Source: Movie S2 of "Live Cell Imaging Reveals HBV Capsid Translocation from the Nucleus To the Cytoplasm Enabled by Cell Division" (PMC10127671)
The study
The authors follow where HBV core protein (Cp), the capsid subunit, is found inside Huh7 human hepatocellular carcinoma cells over about three days after transfection, using fixed-cell immunofluorescence and live imaging of fluorescently tagged Cp. They compare wild-type Cp with mutants that differ in their ability to assemble into capsids.

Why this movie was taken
It is the assembly-incompetent control for the wild-type movie. A Huh7 cell expresses Cp-Y132A-NG, a core protein with a point mutation that prevents capsid assembly, carrying NeonGreen inserted in the Cp spike. Single panel, shown in grey; brightness reports tagged Cp-Y132A. No separate nuclear or membrane marker is described. Whether untagged Cp-Y132A is co-expressed here is not stated clearly. Imaging began about 4 h after transfection, one image every 30 min; the printed clock runs from 0.0 to 73.5 h. No scale is given. Arrows and outlines in some frames were added by the authors.

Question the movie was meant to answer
How is core protein that cannot assemble distributed between nucleus and cytoplasm over time, and does that distribution change with the state of the cell?

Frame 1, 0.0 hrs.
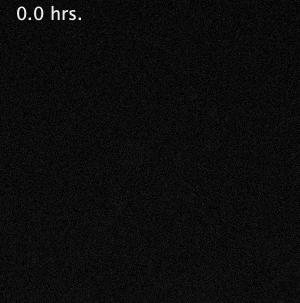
The system is a Huh7 hepatoma cell making the HBV core protein from transfected DNA. Core protein folds into dimers, and in the wild type 120 (sometimes 90) of these normally close into a capsid around viral RNA. Tyr132 lies at the contact between dimers, so from other work Y132A still dimerises but cannot build capsids on its own. Each subunit also carries an arginine-rich C-terminal tail with nuclear import signals, which assembly and phosphorylation can hide or expose. A dimer carrying two NeonGreens, roughly 95 kDa, is probably too large to cross nuclear pores freely, so its location should mostly reflect active import, export and retention, plus mixing whenever the nuclear envelope breaks down in mitosis. The movie therefore asks where core protein goes when capsid formation is removed, and whether cell state shifts it.

At clock zero, about 4 h after transfection, the cell has not accumulated detectable tagged Cp: even strong brightening reveals only noise, with no cell outline or nucleus. Most likely the DNA is still reaching the nucleus, or transcription and translation have only begun; NeonGreen maturation takes minutes, so it probably adds little delay. Because only tagged Cp is visible, the darkness does not show that cells are absent, and nothing can yet be said about localisation.

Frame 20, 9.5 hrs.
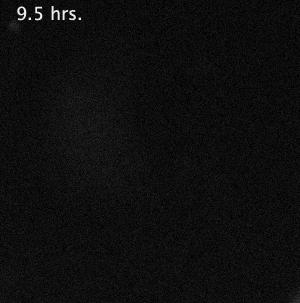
The cell has begun to accumulate enough Cp-Y132A to detect, about 13.5 h after transfection. The area it occupies stays at noise level through 8.0 h, then by 9.5 h holds a faint, broad glow. A plausible cause is that plasmid DNA reached the nucleus, perhaps at a recent division, and that transcription and translation then outpaced loss of the protein. The apparent suddenness may partly reflect slow accumulation crossing the detection limit. A cell already expressing could also have moved in or come into focus, although no signal is seen crossing from the edge.

The new protein forms a smooth haze without resolvable clumps, compatible with soluble dimers, but this signal is too weak and blurred to exclude small aggregates. No nuclear boundary can be made out, so the nucleus-to-cytoplasm balance remains unknown. Weak signal at the field margins from 6.5 h onward probably comes from neighbouring expressing cells; the compact spot near one corner could be a cell fragment or debris.

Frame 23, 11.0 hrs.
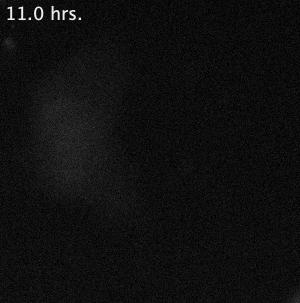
The cell keeps making Cp-Y132A faster than it loses it: its signal climbs at each half-hour step from 9.5 to 11.0 h. Because the glow strengthens largely in place and gradually, the frames favour ongoing synthesis over an already bright cell moving in, although a slow focus change could add to the rise. Tagged protein now reveals the cell's rough extent, with a bright central body and fainter extensions at both ends.

That gradient probably reflects a thick cell body and thin, spread margins filled with soluble dimers. Nuclear enrichment could also brighten the centre, but no sharp nuclear border is resolved. The absence of an obvious dark nucleus argues mildly against strong nuclear exclusion, though out-of-focus cytoplasm could hide one. No distinct clumps appear. The bright body becomes more elongated by 11.0 h, perhaps as the cell changes shape, while its small displacement could include stage drift.

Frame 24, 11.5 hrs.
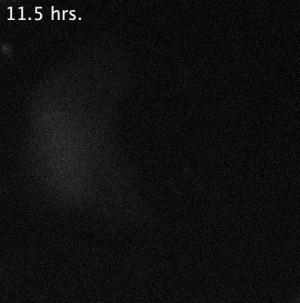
The cell goes on accumulating Cp-Y132A at an undiminished pace: its total signal rises by about a quarter in this half hour, a step about as large as those since 9.5 h. Synthesis therefore probably still outpaces loss, as expected while transfected DNA is being transcribed and few dimers have built up.

The protein keeps the same distribution, strongest along the elongated cell body and fading into the thin extensions at both ends. New dimers are thus adding to the existing pool rather than visibly collecting in one compartment. The haze remains smooth, with no clumps and no nuclear border, so thickness and nuclear enrichment still cannot be separated as causes of the bright centre. The cell has neither rounded up nor divided, so this interval does not yet test whether cell state shifts localisation.

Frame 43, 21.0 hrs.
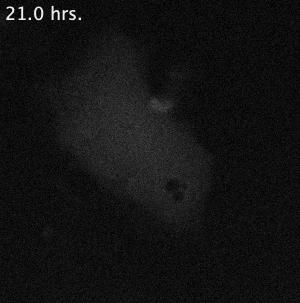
The cell spreads and keeps accumulating Cp-Y132A, its total signal roughly doubling by 21.0 h. Until 19.5 h the protein stays strongest in a compact central body, about twice as bright as the rest of the cell and roundest near 17.5 h. This body could be a nucleus moderately enriched in Cp, or simply the thick part of the cell; its edge is too blurred to decide. Between 19.5 and 21.0 h the contrast falls and the pool looks flatter, just after the holes and margins have sharpened. A cell flattening, or focus moving toward its thin adherent layer, would explain this without Cp leaving the nucleus. Most of the sideways shift before 13.0 h is probably stage drift, since the nearby spot moves similarly.

Clear by 19.5 h and persisting, a few dark holes near one end exclude Cp; they are probably vacuoles or large lipid droplets. The bright patch at the concave edge at 21.0 h could be a membrane ruffle or adherent debris, so it is weak evidence for Cp aggregation. No rounding or division is seen.

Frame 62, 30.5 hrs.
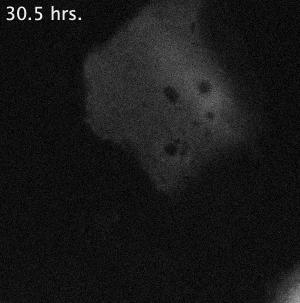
The cell remodels from an elongated form into a broader polygon, and its Cp-Y132A is concentrated in a compact body beside its concave side. From 22.0 h a bright band lies along this side. By 25.5 h, and again at 29.5 h, it is a smooth oval with a fairly steep edge, two to two and a half times as bright as the rest of the sheet. A nucleus enriched in Cp would look like this, though thick cytoplasm around a nucleus could add to it. At 30.0 h the bright part tightens, and by 30.5 h the oval has merged into a more even sheet with sharp margins. A focus shift, or rapid flattening, explains this better than export within an hour.

Total Cp hardly rises until about 26.0 h, then climbs by more than half by 30.5 h; synthesis probably outpaces loss again, with focus contributing. The edge patch of 21.0 h is gone by 21.5 h, arguing against a stable aggregate.

The Cp-excluding holes at one end persist, and more appear in the body at 30.0 to 30.5 h, as vacuoles or lipid droplets newly formed or newly in focus. Nucleoli are unlikely, because untagged Cp-Y132A accumulates in them in fixed Huh7 cells (PMC8545122).

A much brighter cell enters at the corner, showing that expression varies. No rounding or division is seen.

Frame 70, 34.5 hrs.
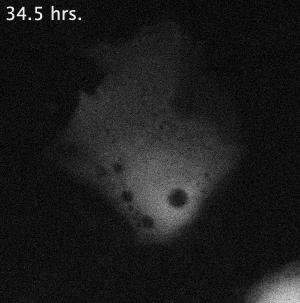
The cell shifts its body toward one end and draws in the opposite side, and its Cp-Y132A redistributes with it. The Cp haze concentrates around the advancing body from 32.0 h while the trailing sheet dims and its margin becomes notched. The body stays nearly twice as bright as its immediate surroundings, which fits thick cytoplasm, a nucleus moderately enriched in Cp, or both. Total Cp rises by about a quarter, so synthesis also contributes. The neighbouring bright cell moves the opposite way, so stage drift cannot account for the shift.

Between 32.0 and 32.5 h a large round compartment that excludes Cp appears over the bright body and then moves with it. A vacuole that fused, swelled or came into focus is the likeliest explanation. A nucleolus is a poor fit: in fixed Huh7 cells untagged Cp-Y132A accumulates in nucleoli (PMC8545122), although the NeonGreen tag might change that. The smaller holes rearrange relative to one another and collect in an arc around the bright body, as cytoplasmic vesicles would if displaced by a nucleus.

The protein remains smooth, and no mitosis is seen.

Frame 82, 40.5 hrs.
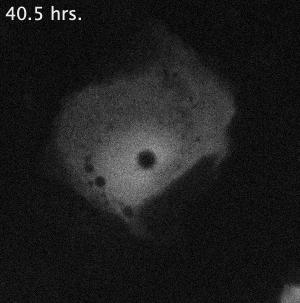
The cell repolarises, and its interior shows a discrete body holding about twice as much Cp-Y132A signal as its surroundings. From 36.5 to 38.0 h this zone has a fairly sharp border and the small vesicles lie just outside it, as expected of a nucleus enriched in Cp. From 39.0 h its edge softens again, probably because focus returns to the adherent layer; thicker cytoplasm could still contribute.

The large Cp-excluding compartment drifts to the zone's corner, and by 38.0 h stands outside it, wrapped in a thin rim of Cp-containing cytoplasm. Within the next half hour it crosses back over the zone, while the small vesicles barely move. This is internal transport rather than whole-cell motion, and a nucleolus could not leave nucleoplasm this way, so the compartment is a cytoplasmic vacuole or large lipid droplet passing above or below the probable nucleus.

The thin sheet flattens and extends on a new side, with a sharp margin by 39.5 h. By 40.5 h the neighbouring edge has drawn in to a taut line, as expected when protrusion and actomyosin contraction shift sides. The bright neighbour withdraws almost completely. The protein stays smooth, and the cell neither rounds up nor divides, so the effect of mitosis remains untested.

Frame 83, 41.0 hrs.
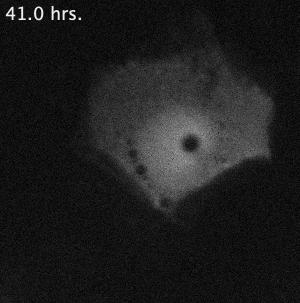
The cell changes little inside and keeps its Cp-Y132A as a smooth, dispersed pool. Its margins, holes and bright zone all jump by a similar distance in the same direction, and the corner neighbour leaves the field as that jump predicts, so most of the displacement is probably a stage shift rather than migration.

Within that shift, the cell trims its outline. The margin beside the small vesicles draws in and becomes slightly concave, the tail shortens, and the far corner of the taut edge fills out. Arcs curving between pointed corners are typical of actomyosin tension between adhesion sites, though no adhesions are labelled here.

The large vacuole stays over the bright zone and nearly holds its distance from the smaller holes, so its rapid internal movement has paused. The zone keeps a little under twice the signal of its surroundings with a soft edge, so moderate nuclear enrichment remains plausible but cannot be separated from thickness here.

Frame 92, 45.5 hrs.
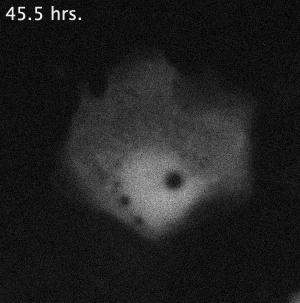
The cell draws its thick body toward the taut concave margin while its thin sheet extends on the opposite side, and Cp-Y132A becomes more unevenly distributed. From about 42.5 h the bright zone grows more compact and brightens by about a quarter, while parts of the sheet dim slightly. Total Cp rises by about a fifth over the same interval, so continuing synthesis could supply much of the gain, with thickening, import or redistribution adding the rest. The old tail fades by about 43.0 h, and the sheet becomes lobed, with a notch by 45.5 h, probably from local protrusion and retraction. Part of the overall displacement may be stage shift, since the corner neighbour reappears.

The zone's edge is steeper by 45.0 h, at about twice the signal of its surroundings, and the small vesicles remain mostly outside it, which makes a Cp-enriched nucleus more plausible. Yet the zone tapers along the taut margin, so thick cytoplasm probably contributes too. The large vacuole stays near the zone's rim. No clumps or mitosis are seen.

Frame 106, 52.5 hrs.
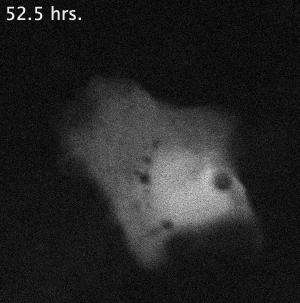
The cell repolarises again, and its probable nucleus becomes more distinct. The bright zone rounds up by 46.5 h, holds two to two and a half times the signal of its surroundings near 47.0 h, and has small vesicles lining its border. This favours a nucleus moderately enriched in Cp-Y132A, yet at 52.5 h the zone is squarer and lies against the concave margin, so thick cytoplasm can still contribute.

Internal traffic keeps the large vacuole moving independently of this zone. It sits at the zone's rim through 50.5 h, slides along it by 51.0 h, then by 51.5 h lies outside, in the thinner strip beside the cell margin, still round and rimmed by Cp-containing cytoplasm. That repeated excursion fits a cytoplasmic vacuole or large lipid droplet. The bright patch beside it at 52.5 h is probably squeezed, thicker cytoplasm.

Meanwhile the notch fills, the vesicle-side margin draws taut, and a tail forms at one end. Cp stays smooth, without clumps, and no division is seen.

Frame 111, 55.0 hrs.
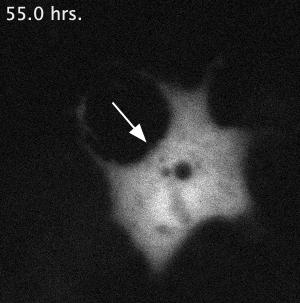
The cell now appears to enter mitosis, which mixes the two Cp-Y132A pools. Until 54.0 h the bright zone stays brighter than the surrounding sheet and rounds up, and the authors' inner outline follows it, probably as the nucleus. By 54.5 h its border is gone and the cytoplasm is nearly as bright, within one half-hour step. Nuclear envelope breakdown explains this best, letting a moderately nucleus-enriched pool of Cp disperse; thickening of the contracting cell also brightens the cytoplasm.

The sheet retracts at the same time, leaving thin strands and deep concave margins, as expected when mitotic rounding disassembles adhesions. At 55.0 h a faint dark band separates two bright central patches, possibly condensed chromosomes excluding Cp, though without a DNA marker this is a guess.

The large vacuole lies over or indents the zone by 53.5 h and survives the border's loss, consistent with a cytoplasmic compartment. The earlier idea that thick cytoplasm could explain the whole bright zone now looks unlikely.

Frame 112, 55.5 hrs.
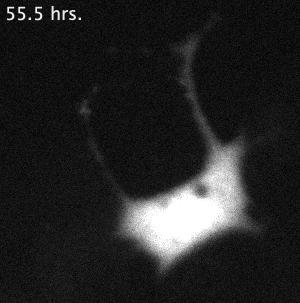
The cell is rounding up quickly, as expected of early mitosis, and this packs its Cp-Y132A into a smaller, thicker body. Within half an hour the remaining sheet collapses toward one side and the footprint shrinks by about a quarter to a third, while the centre brightens to saturation. Total fluorescence does not rise, although saturation clips it, so the gain is mostly the same protein stacked in a taller cell rather than new synthesis.

The cell leaves long, thin strands behind. The tip of one stays where it was while the body pulls away, so this is real contraction rather than stage drift. The strands are probably retraction fibres, held at old adhesion sites; in other cells these guide respreading after division.

The large vacuole persists at the edge of the bright mass, blurred and partly hidden by thicker cytoplasm. Saturation now masks the dark band, so the chromosome guess cannot be tested. Contraction before death could look similar, but no blebbing or fragmentation is seen, and no cleavage furrow yet.

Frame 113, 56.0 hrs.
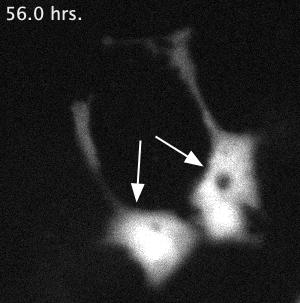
The cell has divided, confirming that the rounding was mitosis rather than contraction before death. Within half an hour, the single saturated mass becomes two bodies, marked by the authors' arrows, with a dark cleft between them. Cleavage therefore comes within about 1.5 h of the nuclear border's loss. A faint haze still spans the cleft and may be an intercellular bridge or blur, so final separation is uncertain.

Both daughters inherit abundant Cp-Y132A, as expected when a soluble pool is cut in two by an actomyosin ring. The large vacuole goes whole to one daughter; the other holds a small, dim hole, probably one of the smaller vesicles.

The strand attached to each daughter thickens, especially toward its far end, suggesting that cytoplasm is flowing back along retained attachments as respreading begins. Each daughter's brightest patch lacks a nuclear border, so thick cytoplasm could explain it, and nuclear re-import cannot yet be judged.

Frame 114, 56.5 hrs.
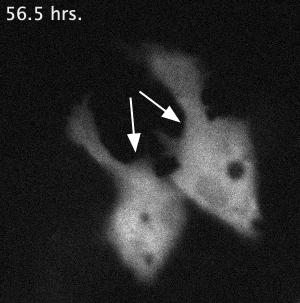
The daughters are respreading fast, so their Cp-Y132A thins out along with the cells. Within half an hour both lose the saturated patches seen at 56.0 h and cover more area, which supports the view that cell thickness, rather than a retained nuclear pool, made those patches bright. The strands broaden into fan-shaped sheets filled with Cp, consistent with cytoplasm re-entering old attachments as actin-driven protrusion resumes. The daughters still touch or overlap at one point beside the cleft, so abscission remains uncertain.

In the daughter carrying the large vacuole, a shallow, oval, dimmer area appears near the margin facing its sister. This is possibly a re-forming nucleus: chromatin and a resealing envelope would exclude much of the dispersed Cp, and re-import would take time. Without a nuclear marker it could also be a thin region or an out-of-focus vesicle. The sister shows two small holes but no clear nucleus. Neither daughter shows nuclear enrichment or clumps.

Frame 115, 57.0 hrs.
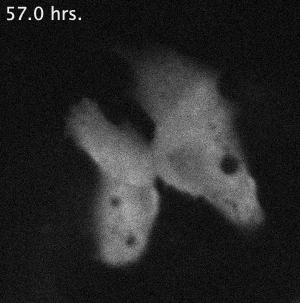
The daughters keep flattening, and each now seems to be rebuilding a nucleus that holds slightly less Cp-Y132A than its cytoplasm. In the vacuole-bearing daughter, the dim oval persists, enlarges and shifts toward the sister while the vacuole barely moves. This favours a nucleus over a fixed thin region, though it could still be a thin or out-of-focus area. The sister shows a fainter dim patch with a curved border beside the daughters' contact, a less certain counterpart.

If these are nuclei, the modest enrichment seen before mitosis has reversed. Probably chromatin and resealing envelopes excluded much of the dispersed Cp, and import has not yet restored it. Because this mutant cannot build capsids, trapping of capsids in the cytoplasm is an unlikely cause.

The retained strands have widened into broad sheets, and Cp is more even as the cells thin. The daughters' point contact has become a longer border, probably adhesion or overlap; abscission remains unresolved. No clumps appear.

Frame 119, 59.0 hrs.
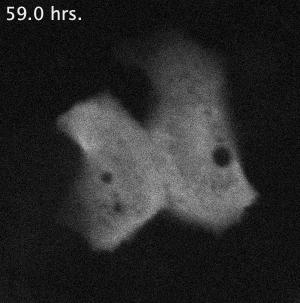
The daughters keep spreading and press together, while Cp-Y132A evens out between the presumed new nuclei and the cytoplasm. In the vacuole-bearing daughter, the dim oval is still visible at 57.5 h, becomes broader and fainter by 58.0 h, and barely differs from its surroundings at 59.0 h. The sister shows a rounded, slightly dim area between its two small holes and the shared border around 58.0 to 58.5 h, which also softens. Gradual import of dimers into enlarging nuclei would explain this, about three hours after cleavage, but cell flattening or a focus change could also reduce the contrast. The enrichment seen before mitosis has not returned.

The angle between the daughters fills in, and their contact lengthens into a broad, poorly resolved zone, probably adhesion with some overlap; this signal cannot show whether abscission is complete. The sister also extends a faint outer sheet, while the vacuole-bearing daughter's long sheet dims as if thinning. The Cp-excluding holes persist, and no clumps form.

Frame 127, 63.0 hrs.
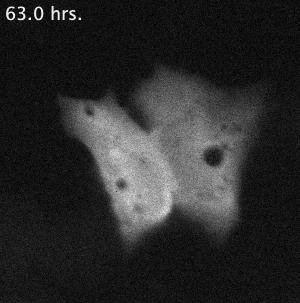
The daughters reshape in opposite ways, while Cp-Y132A stays dispersed and shows no clear return to nuclear enrichment seven hours after cleavage. The sister withdraws its outer sheet and narrows, brightening markedly by 63.0 h; stacking of protein in a thicker cell is likelier than faster synthesis. The vacuole-bearing daughter loses its long sheet and broadens sideways.

Dim, rounded areas, probably nuclei, are visible again: in the sister around 61.0 h, and beside the shared border in the other daughter around 62.5 h. The evening-out at 59.0 h was therefore probably partly focus or flattening, rather than completed import.

The daughters are now probably separate cells. A thin dark gap opens briefly at their contact at 59.5 h, and by 63.0 h brightness steps across a sharp border, although overlap could hide a remaining bridge.

The sister's bright marginal patch at 61.5 h and ring at 62.5 h soon disperse, fitting a ruffle or fold better than a stable Cp aggregate.

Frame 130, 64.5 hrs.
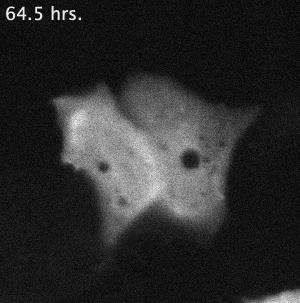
The sister daughter renews protrusion at its outer end, while Cp-Y132A remains a dispersed pool without clear nuclear enrichment 8.5 h after cleavage. By 63.5 h this end broadens and carries curved bright folds; they soften at 64.0 h, and a bright patch lies just inside the margin at 64.5 h. Such rapid rearrangement fits actin-driven ruffles that stack soluble Cp, as suggested for the earlier ring, better than stable aggregates. The small hole there at 63.0 h gives way to a dark gap at the margin itself at 63.5 h, and none is visible at 64.0 h; it may have been a space enclosed by folds or a transient macropinosome, whereas the sister's two deeper holes persist.

The sister's probable nucleus is a smooth oval, at most slightly dimmer than the Cp-rich band along the shared border. Cytoplasm squeezed beside the nucleus, or cell overlap, could make that band.

The vacuole-bearing daughter draws its outer side into a concave arc, probably under actomyosin tension, and keeps its vacuole. A much brighter cell enters at the corner.

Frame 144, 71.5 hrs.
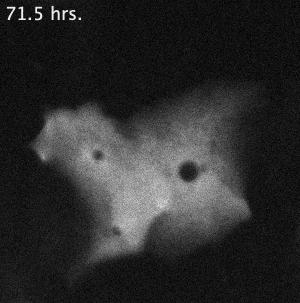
The daughters keep remodelling while their Cp-Y132A stays dispersed, with no convincing return to nuclear enrichment 15.5 h after cleavage. Total Cp rises by only about 5% over these seven hours, much more slowly than before division, so loss, perhaps with bleaching, now nearly balances synthesis. The sister stretches along its axis: its two Cp-excluding holes move to about twice their earlier separation, mostly after 68.0 h, so its interior is lengthening too. By 71.5 h its brightest protein fills a broad zone between the deeper hole and the shared contact, roughly a tenth brighter than its surroundings at 71.0 h. Cytoplasm shifting with the body could explain this, or modest nuclear enrichment.

The sister's patch of 64.5 h moves to the margin and peaks at 65.0 h, then is gone by 65.5 h. Others come and go at 66.0 to 66.5 h and 70.0 to 70.5 h, again fitting ruffles rather than Cp aggregates.

The vacuole-bearing daughter forms pointed protrusions around a concave margin at 68.0 h, then spreads thin sheets on opposite sides. Its vacuole persists, with smaller vesicles gathered beside it. The brightness step between daughters softens by 71.5 h, probably through overlap or blur; this does not show that they have rejoined.

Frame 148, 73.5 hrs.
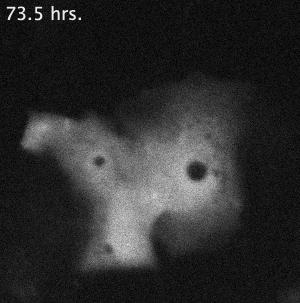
The daughters end the movie still moving, with Cp-Y132A dispersed through both and modest nuclear enrichment possible but unproven. The sister keeps stretching: its outer end narrows into an arm with a Cp-rich tip, its two holes part slightly further, and protein concentrates toward the opposite end while the middle dims. From 72.5 h this bright zone is elongated and fairly steep-edged, with the deeper hole at its border, resembling the probable nucleus before mitosis. Yet it reaches almost to the cell margin, so thick cytoplasm could explain it.

The vacuole-bearing daughter draws in its sharp corner between 72.5 and 73.0 h, probably by losing adhesion there, and Cp then brightens around the vacuole, as retracted cytoplasm would do. A curved bright line at the daughters' contact at 72.0 to 72.5 h supports a retained boundary, so the softening at 71.5 h was probably blur or overlap.

Through 17.5 h after cleavage, no stable clumps appear, consistent with unassembled protein, although single capsids would be unresolvable here.

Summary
The Huh7 cell makes tagged Cp-Y132A from transfected DNA. The protein should form dimers but not capsids, so its location reflects nuclear import, export, retention and mitotic mixing. No Cp is detectable at 0.0 h; it appears by 9.5 h and accumulates as a smooth pool, with a pause at about 21.0 to 26.0 h. A compact body about twice as bright as the rest of the cell is present for most of the time from about 10.5 h. It is a discrete oval at 25.5 and 29.5 h, looks flatter at 20.5 to 21.0 and 30.5 to 31.0 h, probably with focus or cell thickness, and is sharply bordered at 36.5 to 38.0 h and from 45.0 h. It is probably a nucleus moderately enriched in Cp, and persists to 54.0 h. Its border disappears by 54.5 h, probably through nuclear envelope breakdown. The cell rounds up by 55.5 h and has cleaved by 56.0 h, and both daughters inherit abundant Cp. They respread along retained strands, and by 57.0 h their probable nuclei are slightly dimmer than the cytoplasm, about 0.8 of its brightness. This contrast fluctuates, weaker at 59.0 h and clearer around 61.0 to 62.5 h. Accumulation nearly stops after about 66.5 h. At 73.5 h Cp remains dispersed, with modest nuclear enrichment in one daughter possible but unproven.

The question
The movie answers partly. Cp-Y132A occupies the cytoplasm throughout and probably the nucleus too, without stable clumps. Its distribution seems to change with cell state: probably moderately nuclear through much of the time before mitosis (25.5, 37.5 and 46.5 to 54.0 h are clearest), mixed at 54.5 h, and slightly depleted from probable daughter nuclei at 57.0 h, with no convincing re-enrichment by 73.5 h. The loss of the border followed by division is the strongest evidence that the bright zone was a nucleus. However, there is no nuclear marker, focus and cell thickness alter brightness, and only one division is followed. In the wild-type movie the single nucleus is bright and textured, small puncta appear in the cytoplasm, and 1.5 h after cleavage daughter nuclei have about half the brightness of the cytoplasm. The mutant's nuclear depletion after division is therefore milder, comparing one cell of each.

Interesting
1. The probable nuclear enrichment persists until rounding begins, 1.5 to 2 h before cleavage is seen. The wild-type cell instead loses its bright nuclear signal by 38.5 h, about 2.5 h before its cleavage at 41.0 h. Assembly might change how Cp leaves the nucleus, but the gap is small and this is one cell each. I have low confidence. Many cells with an H2B marker and a nuclear envelope marker, aligned to envelope breakdown, would test it.

2. The daughters do not clearly regain enrichment for 17.5 h, although capsids should not be trapping Cp in their cytoplasm and free core protein can bind importin beta in vitro (PMC4982637). Import could be slow, export active, or nuclear retention limited to a later cell-cycle stage. I have moderate confidence in the delay, low in any cause. Nuclear photobleaching and C-terminal phosphorylation mutants would test import; an inhibitor of the relevant export pathway would test export.

3. A large Cp-excluding compartment appears around 32.0 to 32.5 h, roams the cell, leaves the bright zone at 38.0 and 51.5 h, survives mitosis and passes whole to one daughter. It is not a nucleolus, where untagged Cp-Y132A accumulates in fixed cells (PMC8545122); the smooth bright zone shows no such nucleolar accumulation here, perhaps because of the tag, the timing or blur. I am confident it is cytoplasmic, but not whether it is a vacuole or lipid droplet. Lipid and lysosome dyes, with untransfected controls, would identify it and show whether Cp expression matters.

